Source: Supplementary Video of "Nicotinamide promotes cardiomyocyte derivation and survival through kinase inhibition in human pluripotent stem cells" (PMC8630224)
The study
The authors turn human embryonic stem cells into mesoderm progenitors with the GSK3β inhibitor CHIR99021 (one day) in chemically defined, albumin-free medium on matrigel. They then test how nicotinamide, a form of vitamin B3, affects which cell types form, including heart muscle cells.

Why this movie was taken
It is the only supplementary video, cited where the authors describe cultures given nicotinamide (routinely 20 mM, day 1 to day 5 of differentiation). The passage concerns about day 7 or 8; the exact day filmed is not stated. The line is probably H1, used for most experiments, but this is not confirmed for the movie. It is a single panel of transmitted light (apparently phase contrast or bright field), with no fluorescent marker, so colours report nothing specific. No untreated control is shown. The paper does not name the large dark rounded areas. Frame interval and playback speed are not given, and no clock is printed. A bar at the top carries a length label that appears to read 1 mm but is hard to read.

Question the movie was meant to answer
What, if anything, do the cells in the treated culture do during the recording, and is it the same across the field?

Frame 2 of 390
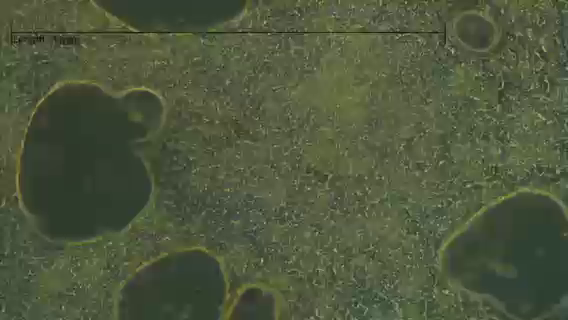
This culture is a human embryonic stem cell population leaving pluripotency. One day of CHIR99021 blocks GSK3β, which stabilises β-catenin and pushes the cells into mesoderm. In other work, such progenitors can become heart muscle, smooth muscle, endothelium or stroma, depending on later signals. Nicotinamide, given after that step, feeds NAD synthesis, but at millimolar doses it also inhibits sirtuins, PARPs and some kinases, so it could shift that choice. If cardiomyocytes have formed, they should show it mechanically: spontaneous action potentials admit calcium, sarcomeres shorten, and gap junctions spread the beat between neighbours. The movie can therefore test whether cells contract, and whether distant regions do so together.

At present the cells form a dense, nearly continuous sheet, whose fine, bright-edged texture suggests tightly packed cells, though individual borders are mostly not resolved. Several smooth, rounded dark areas interrupt it, some lobed or paired, with bright rims. If the bar is 1 mm, the largest spans roughly 0.3 mm and the smallest about 0.1 mm. They are probably openings from which the sheet has withdrawn, edged by thickened cells, though fluid-filled domes or dense aggregates cannot be excluded from one blurred frame. One still frame cannot show contraction, and without a lineage marker the sheet cannot yet be called cardiac.

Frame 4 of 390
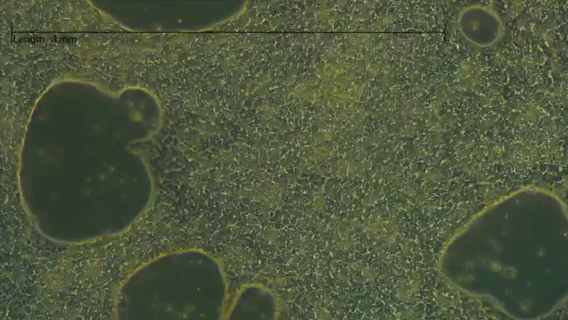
The cell sheet deforms for the first time, and it spreads apart, which points to tension being let go inside connected tissue. Little moves at first. In the last step the small rounded area beyond the end of the length bar shifts about 15 µm away from the sheet's centre (if the bar is 1 mm), while mid-sheet landmarks shift about 15 µm the opposite way. The side lobe of the large paired area moves outward by roughly 10 µm, and the tip of the large area at the far edge is displaced by a similar amount. Stage drift would move everything alike, so the forces are local. Lengthening of the tissue between mid-sheet and the small area most simply means that cells there are relaxing after an earlier pull, though outward pulling from the surroundings could look the same. Sarcomere relaxation would suit so quick a change, but one displacement shows neither rhythm nor cardiac identity.

The dark areas look uniform inside, with only scattered specks. That fits cell-free gaps with debris or loose cells, bordered by a thickened sheet edge, better than thick aggregates.

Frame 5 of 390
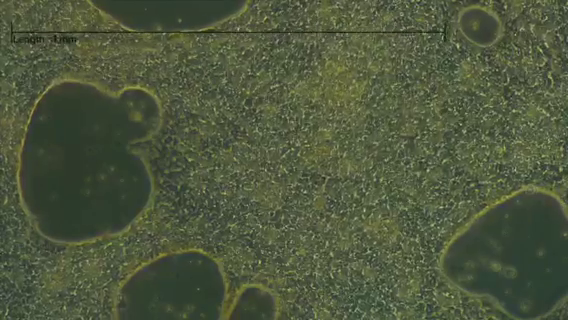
The sheet mostly holds the spread shape it reached in the previous step. Mid-sheet, the small rounded gap and the side lobe stay within about 1-2 µm (if the bar is 1 mm), so the displacement has not reversed. The cells have probably settled toward rest; with the frame interval unknown, one step cannot exclude a pause under outward tension.

The tissue near the small gap is still adjusting. Landmarks between the gap and the centre shift 3-4 µm toward the gap and the length bar, and the outer margin of the large paired gap slides about 3 µm, while the lower part of the central sheet barely moves. Specks inside the gaps stay put, so these small shifts are real tissue movement. They are probably the tail of relaxation in regions that release more slowly, passed on through cell-cell and matrix attachments, or else the first hint of the next pull. A return movement followed by repeats would be needed to support beating.

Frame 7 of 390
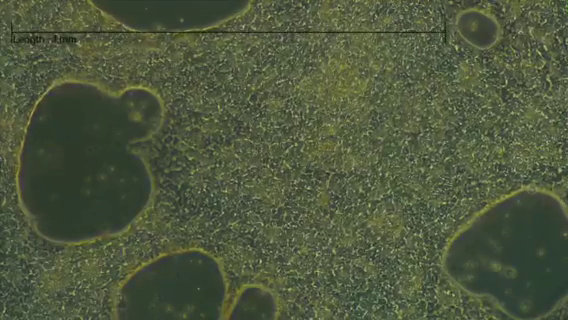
The sheet now pulls together, mostly toward a zone between its centre and the small rounded gap. Landmarks in mid-sheet move roughly 15 µm (if the bar is 1 mm) toward that zone, while the small gap shifts about 10 µm back toward them. The side lobe of the large paired gap moves about 7 µm toward the sheet, and the tip of the far-edge gap is carried roughly 12 µm toward the same zone. Opposed displacements like these rule out simple stage drift. Nearly all the movement occurs in one frame step, and the tissue then eases back by only a few micrometres.

Convergence fits cells shortening together in the intervening sheet, probably through actomyosin and perhaps sarcomeres, with the gap margins passively dragged along. It undoes most of the earlier spreading, so the preceding pause is more likely to have been rest than held tension. A release followed by a rapid pull strengthens the case for beating, but one sequence does not establish a rhythm, and cardiac identity remains unproven.

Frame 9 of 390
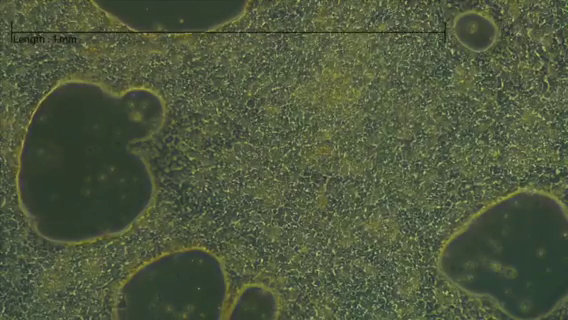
The focus of pulling shifts within the sheet, so contraction is neither uniform nor confined to one spot. Tissue between the mid-sheet and the small gap, drawn toward that gap in the last pulse, reverses by roughly 10-20 µm (if the bar is 1 mm). The tip of the far-edge gap also reverses, advancing about 10 µm into the sheet. The small gap, however, keeps moving inward by about 9 µm, and the side lobe edges some 5 µm further toward the sheet.

Elastic recoil alone should have carried all these parts back outward, so cells between the mid-sheet and the small gap are probably still shortening while others relax or are pulled along. Different regions are therefore at different stages of the same pulse. Release, pull and partial return have now followed one another, which strengthens the case for beating, though a regular rhythm is still unshown.

Specks inside the far-edge gap stay put while its margin slides past them, which supports a cell-free gap with debris resting on the substrate.

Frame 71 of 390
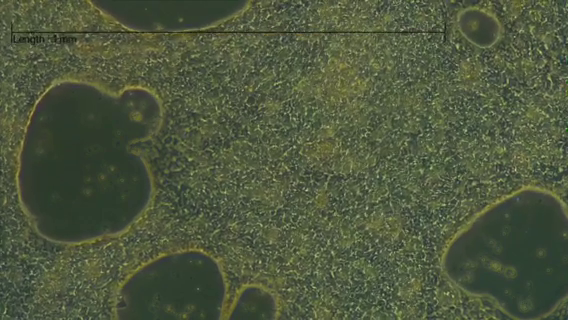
The sheet contracts and relaxes repeatedly, supplying the rhythm that was missing before. Over about seven frames, mid-sheet landmarks swing roughly 10-20 µm (if the bar is 1 mm) and come nearly all the way back. The small gap, the side lobe and the far-edge tip all now sit several micrometres further from mid-sheet than in the last note, as expected if the tissue between them has lengthened during relaxation. Specks inside the gaps stay fixed, so the cells move, not the stage.

Fast, reversible, self-repeating shortening most probably comes from cardiomyocytes: calcium rises, sarcomeres shorten, then calcium is pumped away and elastic tissue recoils. Movement of margins on several sides of the sheet suggests electrical coupling, though passive tugging could carry some of them. Smooth muscle is less likely, but unknown timing and no marker leave identity inferred.

Gap outlines and sheet texture are otherwise unchanged, so many beats have neither torn nor visibly remodelled the tissue.

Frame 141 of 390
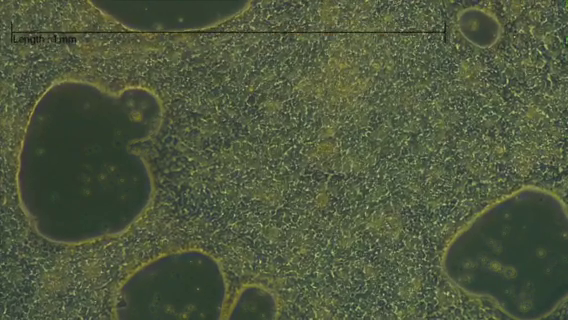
The sheet is still beating, on average about once every seven frames. Mid-sheet landmarks start displaced toward the small gap, swing roughly 15-20 µm (if the bar is 1 mm) back to their relaxed place, stay there for several frames, and have moved toward the gap again by the end. The following beat thus finds the tissue close to where this one did, which suggests that cells relax fully between beats and that attachments to neighbours and matrix recoil elastically. Frames in this file are unevenly spaced and some are out of order, so stroke speed cannot be read from single steps.

A stable rhythm probably reflects spontaneous pacemaking by immature cardiomyocytes, with gap junctions spreading each action potential. All margins take part: the small gap and the far-edge tip each move about 14 µm, and even the large paired gap's outer margin moves about 9 µm. They do not move in unison, for the small gap is still drawn inward after the mid-sheet has already returned. Contractile or passively pulled tissue therefore reaches across the field.

Gap outlines and sheet texture match the last note, so the tissue has not visibly remodelled or fatigued. Without a control, beating cannot be credited to nicotinamide.

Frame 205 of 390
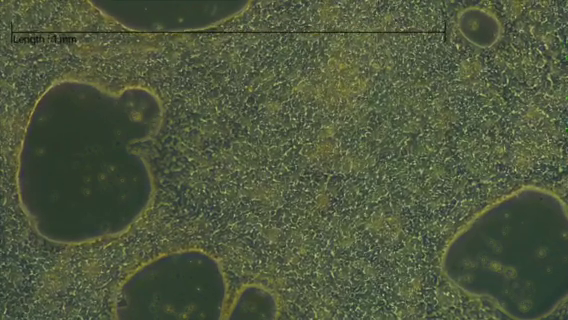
The sheet still beats about once every seven frames on average, and parts of it contract and relax in a set order. Mid-sheet landmarks move first, by roughly 18 µm (if the bar is 1 mm) toward the small gap, while the gap comes about 11 µm inward to meet them. The mid-sheet then goes back by about 16 µm while the small gap is still held inward; the gap releases only afterwards. Most of the tissue then rests, and by the last frame the mid-sheet has moved about 11 µm toward the gap again, so the next beat has begun. Because frames are unevenly spaced and partly out of order, the order of regions is firmer than the length of any hold.

The same order appeared in the opening beats, so it is probably a property of the tissue. An action potential spreading through gap junctions could activate regions in sequence, and neighbouring cells would pull the mid-sheet back as the first zone relaxes. Regional differences in contraction duration or stiffness could also produce the lag.

Gap outlines and sheet texture show no clear lasting change, so force-bearing attachments appear to withstand many beats.

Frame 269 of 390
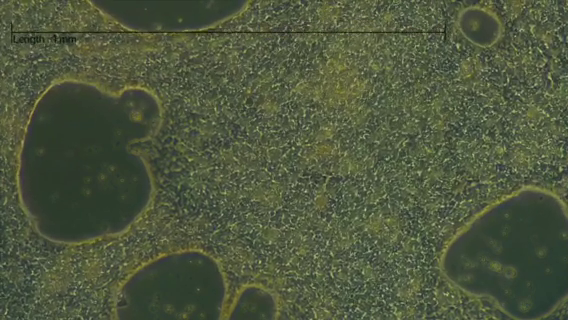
The sheet keeps beating about once every seven frames on average, still in two stages, so excitation and relaxation appear stable over many cycles. The interval opens with the mid-sheet already partly drawn toward the small gap. The gap then moves about 14 µm inward (if the bar is 1 mm) as the mid-sheet comes toward it, and the mid-sheet afterwards goes back by about 17 µm to its relaxed place. With the mid-sheet fully returned, tissue beside the small gap is still 11-14 µm from its own relaxed position, and the gap margin itself has only partly withdrawn; both are back by the end. The lag at this margin is therefore present in this beat too.

Cells nearer the gap probably relax later, either because an action potential reaches them later or because their contraction lasts longer. The mid-sheet ends several micrometres from where the interval began only because that first view caught it part-way through a stroke, so no active overshoot need be invoked.

Gap outlines and debris keep their arrangement, and the tissue passes through the same positions as in earlier beats: I see no lasting remodelling or fatigue.

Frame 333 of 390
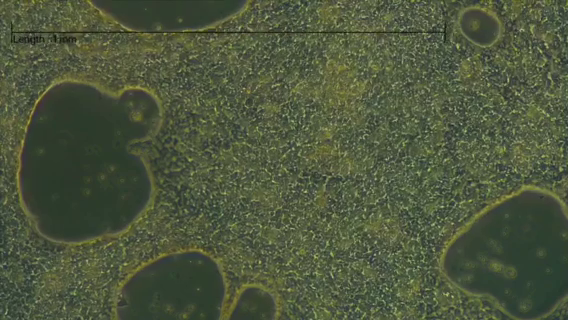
The sheet is still contracting in two stages, with its opposite margins drawn inward together. This interval opens with mid-sheet landmarks part-way through their stroke toward the small gap. The small gap then moves about 13 µm inward (if the bar is 1 mm) and the side lobe across the sheet about 7 µm toward the centre. The mid-sheet returns to its relaxed place, by about 14 µm in the main step, while tissue beside the small gap still lies 12-15 µm from its own relaxed position; that tissue lets go last. Convergence of opposite margins is hard to explain by recoil alone, so it supports cells between them shortening or staying short as the mid-sheet relaxes, through delayed excitation or longer contraction.

After seven frames the mid-sheet is still about 10 µm from where this interval began, because these unevenly spaced frames cover slightly less than one full cycle; it need not mean a slower or irregular beat.

Gap outlines and resting debris match the last note. The tissue therefore sustains contraction without visible fatigue or remodelling.

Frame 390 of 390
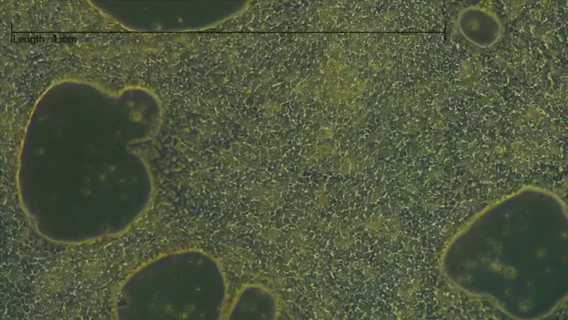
The sheet ends the movie still beating about once every seven frames on average, again in two stages. Mid-sheet landmarks move roughly 16 µm (if the bar is 1 mm) toward the small gap, while that gap comes about 13 µm inward and the side lobe opposite about 9 µm. The mid-sheet then returns with both margins still drawn in; they release together afterwards, before a brief rest, and by the last frame the next stroke is starting. The order matches the earlier beats, so the lag between mid-sheet and margins is a steady feature of this tissue.

Margins held inward around a mid-sheet that has already returned imply shortening somewhere between them, probably in cells activated later by conducted action potentials or relaxing more slowly.

Each stroke is as large as those near the start, and the tissue passes through the same sequence of positions, so there is no visible fatigue or remodelling. The culture thus contains coordinated but regionally uneven contractile tissue, most probably cardiomyocytes. Their identity and exact coupling remain inferred, and without a control nicotinamide's contribution stays untested.

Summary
Human embryonic stem cell derivatives form a dense, connected sheet that contracts rhythmically. Most probably, immature cardiomyocytes fire spontaneously, calcium triggers sarcomere shortening, gap junctions pass excitation onward, and attachments to neighbours and matrix transmit force and recoil. The sheet surrounds several probable cell-free gaps. It first visibly spreads apart by frame 4, pulls toward a zone between mid-sheet and the small gap by frame 7, and partly returns by frame 9. It then completes about 55 beats, averaging 7.1 frames each. Frames in the file are unevenly spaced, and about a quarter of steps run backward in the beat, so single steps do not give stroke speed or hold time. Put back in order, the rhythm is very regular. Mid-sheet tissue moves about 19 µm per beat (if the bar is 1 mm), tissue between it and the length bar up to about 25 µm, and gap margins about 7-16 µm. In every beat the mid-sheet moves and returns first, and the small gap and side lobe follow. Stroke size changes by no more than about 6% from start to end, and gap outlines and debris keep their arrangement, so I see no fatigue or remodelling.

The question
The cells contract and relax repeatedly, and they do so unevenly across the field. A broad band, from beneath the length bar to beside the far-edge gap, is compacted by about 10% in area at the height of the beat, whereas the lower mid-sheet is first stretched by about 8% and compacts little. Tissue beside the inner face of the large paired gap moves least, only a few micrometres in places. Fixed debris beside moving margins rules out stage drift. The movie answers clearly what the cells do and shows that the field is not uniform, though strain alone cannot fully separate active shortening from passive pulling. It cannot give beats per minute, confirm cardiomyocyte identity, or show that nicotinamide caused the beating, since there is no clock, marker or untreated control.

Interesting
1. Regions move in sequence: the small gap follows the mid-sheet by about a tenth of a cycle when drawn in and nearly a quarter of a cycle on release. Because the release lag is longer, contraction duration or stiffness probably differs between regions. Conduction may be too fast to explain it alone: in other work, day-18 stem cell-derived cardiomyocyte monolayers conducted at about 35 mm/s [PMC5339708], which would cross this field in roughly 40 ms, although younger cells may be slower. In other cardiomyocyte sheets too, contraction and relaxation waves did not simply follow the electrical one [PMC7511828]. I am confident of the lag, less of its cause. High-speed calcium or voltage imaging with displacement tracking, before and after a gap-junction blocker, would separate these.

2. One zone compacts strongly while its neighbour is stretched first. This could mean patches of strong, early-contracting cells pulling on weaker or non-muscle tissue. I am confident of the strain pattern and only moderately of this reading. Calcium imaging followed by troponin staining of the same field would test whether the stretched zone holds fewer or later-firing cardiomyocytes.

3. Smooth, bright-rimmed gaps persist through all these beats. The sheet may have retracted under its own tension, with thickened or anchored cells bordering each gap. I am confident the outlines persist, but only moderately that the gaps are cell-free. Confocal imaging of nuclei, actin and troponin, plus earlier time-lapse with and without myosin inhibition, would show how they form.

